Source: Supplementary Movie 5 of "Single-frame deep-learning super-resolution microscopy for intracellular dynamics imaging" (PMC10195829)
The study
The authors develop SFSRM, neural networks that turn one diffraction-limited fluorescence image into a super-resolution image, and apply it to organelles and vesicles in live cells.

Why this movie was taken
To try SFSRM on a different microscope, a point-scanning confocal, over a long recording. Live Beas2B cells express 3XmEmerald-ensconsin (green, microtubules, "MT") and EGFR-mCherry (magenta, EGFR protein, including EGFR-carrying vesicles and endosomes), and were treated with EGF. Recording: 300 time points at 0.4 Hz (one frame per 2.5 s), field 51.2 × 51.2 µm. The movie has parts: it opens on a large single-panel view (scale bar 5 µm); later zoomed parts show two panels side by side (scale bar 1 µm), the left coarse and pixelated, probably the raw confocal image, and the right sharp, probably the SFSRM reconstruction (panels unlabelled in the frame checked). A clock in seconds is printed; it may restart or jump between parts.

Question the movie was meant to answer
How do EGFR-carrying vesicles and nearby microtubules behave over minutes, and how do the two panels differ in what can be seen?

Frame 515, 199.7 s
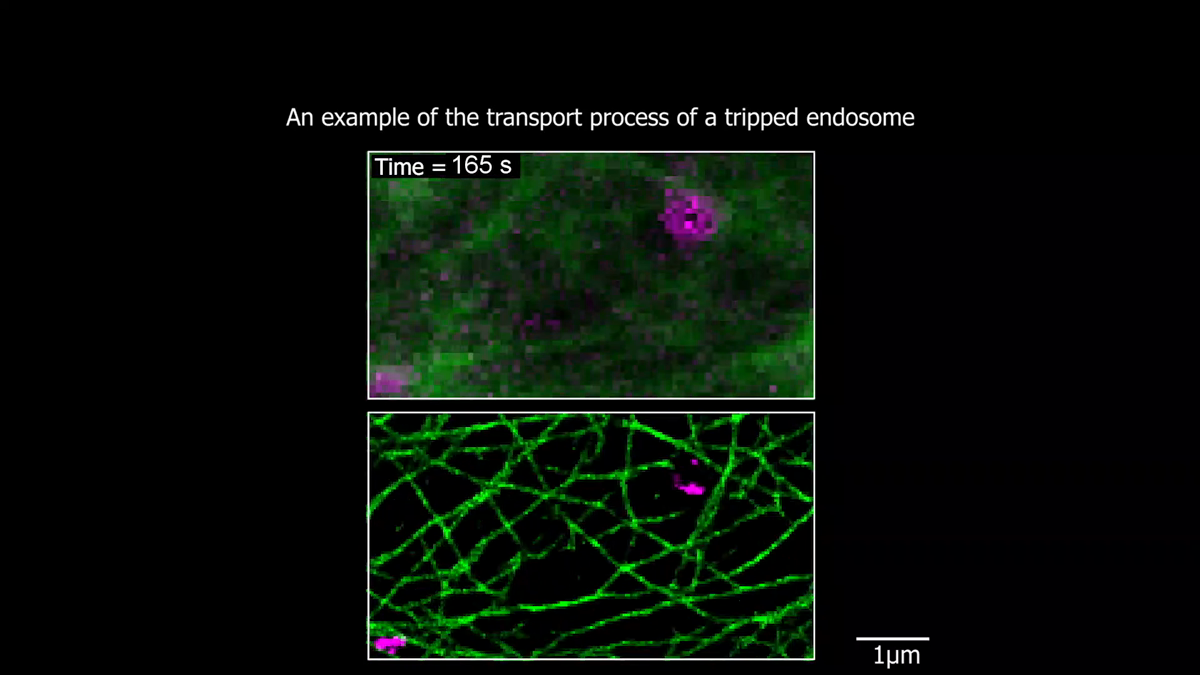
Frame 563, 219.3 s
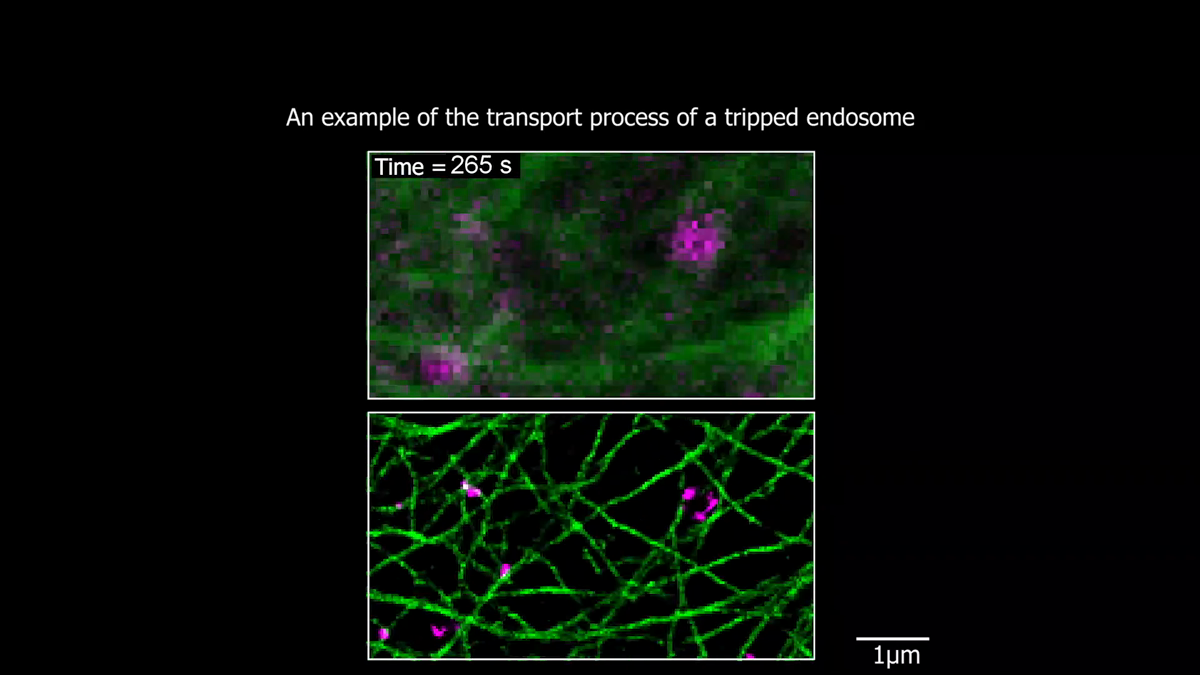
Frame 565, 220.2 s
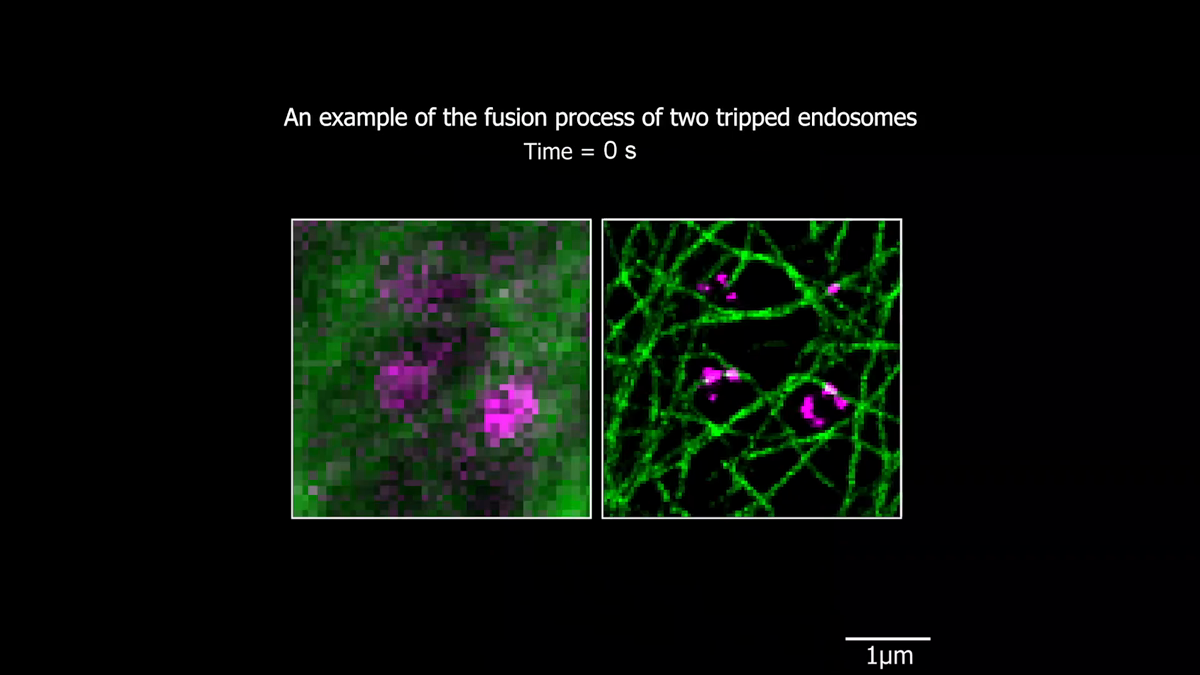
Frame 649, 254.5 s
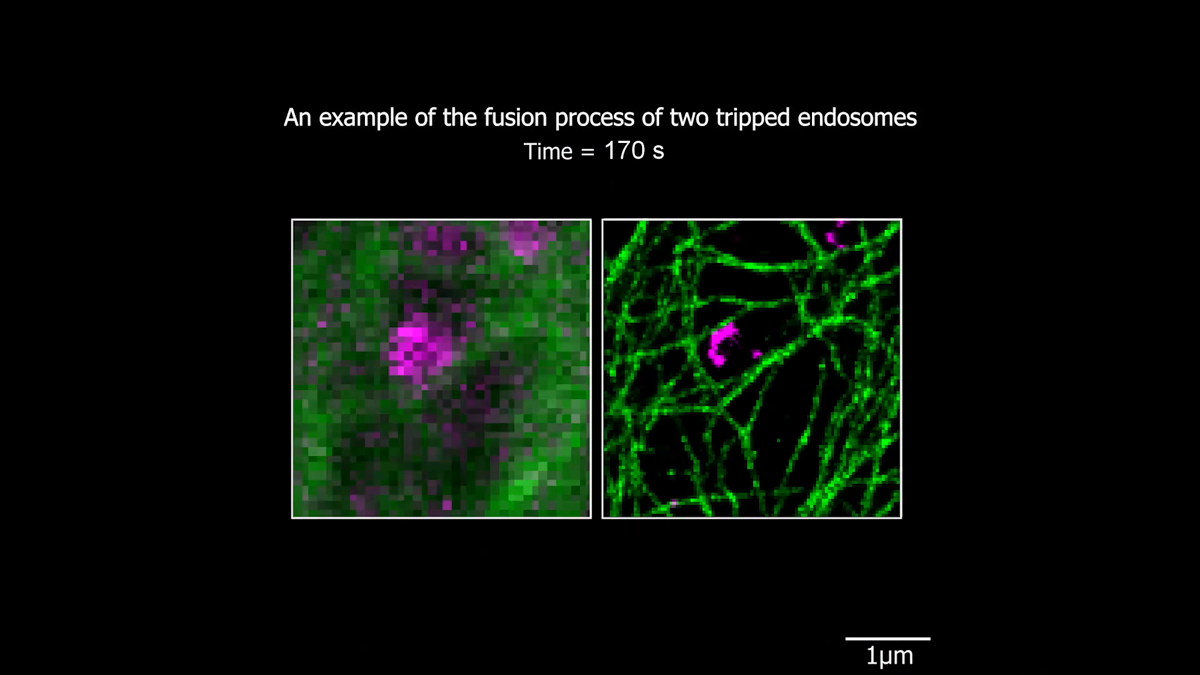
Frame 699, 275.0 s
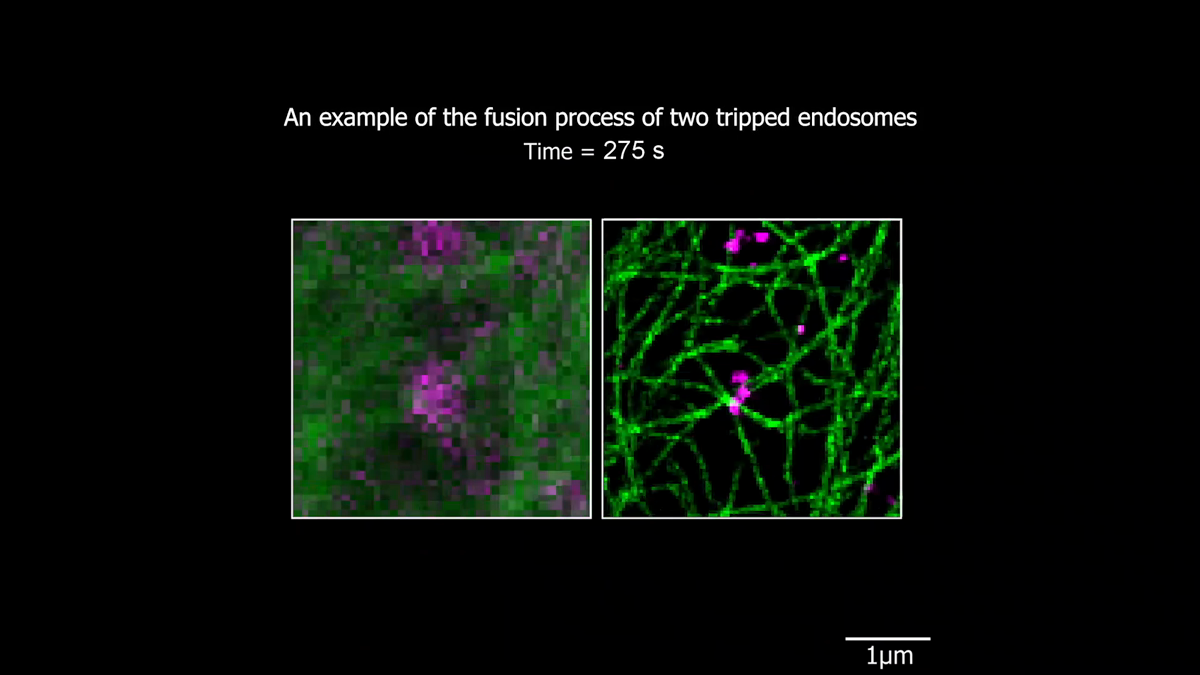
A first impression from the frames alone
The partners dock across a microtubule strand and remain a doublet for tens of seconds before becoming one. Seen: the partners begin in adjoining meshes, meet at the strand that separated them, and overlap its signal at about 75 s before a single raw body remains on one side. A filament expected to be a barrier instead lies at the contact site. Inference: the strand may act as a docking platform, with both endosomes' motors on the same filament, and the merged body may then slip to one side. They could instead lie above or below the filament. This is a stronger and more specific idea than general retention by a grid.

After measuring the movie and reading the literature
Two endosomes straddle a microtubule before merging
In one event, two EGFR-carrying endosomes on opposite sides of a microtubule strand came together across it, stayed two-lobed for about 35 seconds and then became one body on one side; the paper's own figure shows this event, and nothing shows that the strand helped.

The first reader saw two EGFR endosomes meet at the microtubule strand between them, linger as a pair and become one body on one side. That holds for this one event, in the raw confocal data as well as in the reconstruction. The strand is visible in raw green, and raw EGFR passes from two bodies to an elongated doublet to one compact body. Fitted separation falls from 1.3 µm to a plateau of 0.50-0.61 µm in nine of nine decoded frames, clock 40 to 75 s, and ends abruptly at frame 603. In all nine the lobes lie on opposite sides of the strand; afterwards one body lies on the upper-left side and the strand is unchanged. Summed EGFR is similar before and after. The whole-cell view shows the same event. Contact starts near 40 s; 75 s is when the doublet resolves.

The proposed meaning, a docking platform, is untested. It needs depth, a mixing readout, many contact sites against randomised positions, and strand cutting; this movie has none. Two bodies starting in adjoining meshes must meet, in projection, at whatever separates them. Some measurements lean towards a platform: the contact midpoint is closer to a filament than most random points, and doublet and strand shift together (r=0.66, p=0.055). But 3-16% of random points per frame are as close, from one event, and shared motion persists after the body has moved 0.39 µm away, a control itself weakened by late drift. One comparison pair, in Movie 6 without microtubule label, also stays side by side for over a minute before forming one ring. My search for further encounters missed the known event, so it says nothing about frequency.

My reading, inferred, is that the endosomes adhered with the strand above or below their contact and then coalesced into the larger clearing; the strand was neutral or a mild obstacle, which these data cannot separate. Endolysosomes elsewhere pause at microtubule obstacles and may pass them by moving in depth, and microtubules speed Chlamydia inclusion fusion without being required.

The source paper already prints this event as Fig. 6c: endosomes on either side of a strand, overlap across it, and one ring at 50 s, matching frame 607 when figure time zero is frame 583. Its text says grids participate in fusion; the passages read do not discuss the strand or the dwell. What is left as new is a measurement of one published example, with its mechanism undecided.

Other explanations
1. Docking platform, both endosomes' motors on the filament (about 15%). For: midpoint offset from strand 0.01 µm, SD 0.04 µm; co-movement r=0.66; midpoint 0.00-0.027 µm from a reconstructed filament against a random median of 0.07-0.08 µm. Against: 3-16% of random points per frame are as close, 8 frames of one event are not independent, and choosing a contact between meshes guarantees nearness. Co-movement is at least as strong after merging, with the body 0.39 µm away (r=0.81, n=18), though drift of up to about 20 px late in that window inflates it, so this control is weak.
2. Strand as barrier delaying coalescence (about 20%). For: lobes held about 0.55 µm apart on either side. Against: the Movie 6 pair lingers too, but its microtubules are unlabelled. Cannot be separated from the main explanation.
3. No fusion: one body over the other, or lost from focus (about 5%). Against: summed EGFR is similar and one body persists for over a minute. Not excluded, since mixing was not measured.
4. Reconstruction artefact: rejected for the main facts, all seen in raw pixels; fine white overlap spots and EGFR fragments in the right panel are not trusted.

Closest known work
Nearest: PMC10195829 (opened), the same event in Fig. 6c. Left as new: only the measurements (about 35 s at 0.50-0.61 µm, position relative to the strand).
PMC5482975 (opened): endolysosomes pause at microtubule steric obstacles depending on size, and off-axis 3D motion may help them pass obstacles; fits overpassing. Differs: no fusion studied; it proposes testing intersections against fusion and fission.
PMC3750546 (opened): nocodazole delays but does not abolish Chlamydia inclusion fusion, so microtubules speed it without being required. Differs: inclusions, no contact-site mapping.
PMC9359993 (passages): kiss-and-run of vesicles with sorting endosomes; no microtubule geometry in the passages read.
PMC9845747 (passages): review; cites Mohan 2019 (PMC6363446), on detyrosinated microtubules constraining lysosomes and facilitating lysosome-autophagosome fusion. That paper could not be opened and is a lead only; it may already hold the platform idea.

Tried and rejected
No duplicated or spliced frames (frame difference steady after the first excerpt frame, 4.0-4.9). Reconstruction-only effect rejected with raw channels. Simple loss of one endosome made unlikely by similar summed EGFR. Co-movement as proof of attachment not accepted: also present after separation, but that control is contaminated by late field drift. Search for other encounters insensitive. Automatic Movie 6 peak finding was unreliable because it split ring-shaped endosomes; its dwell rests on the montage.

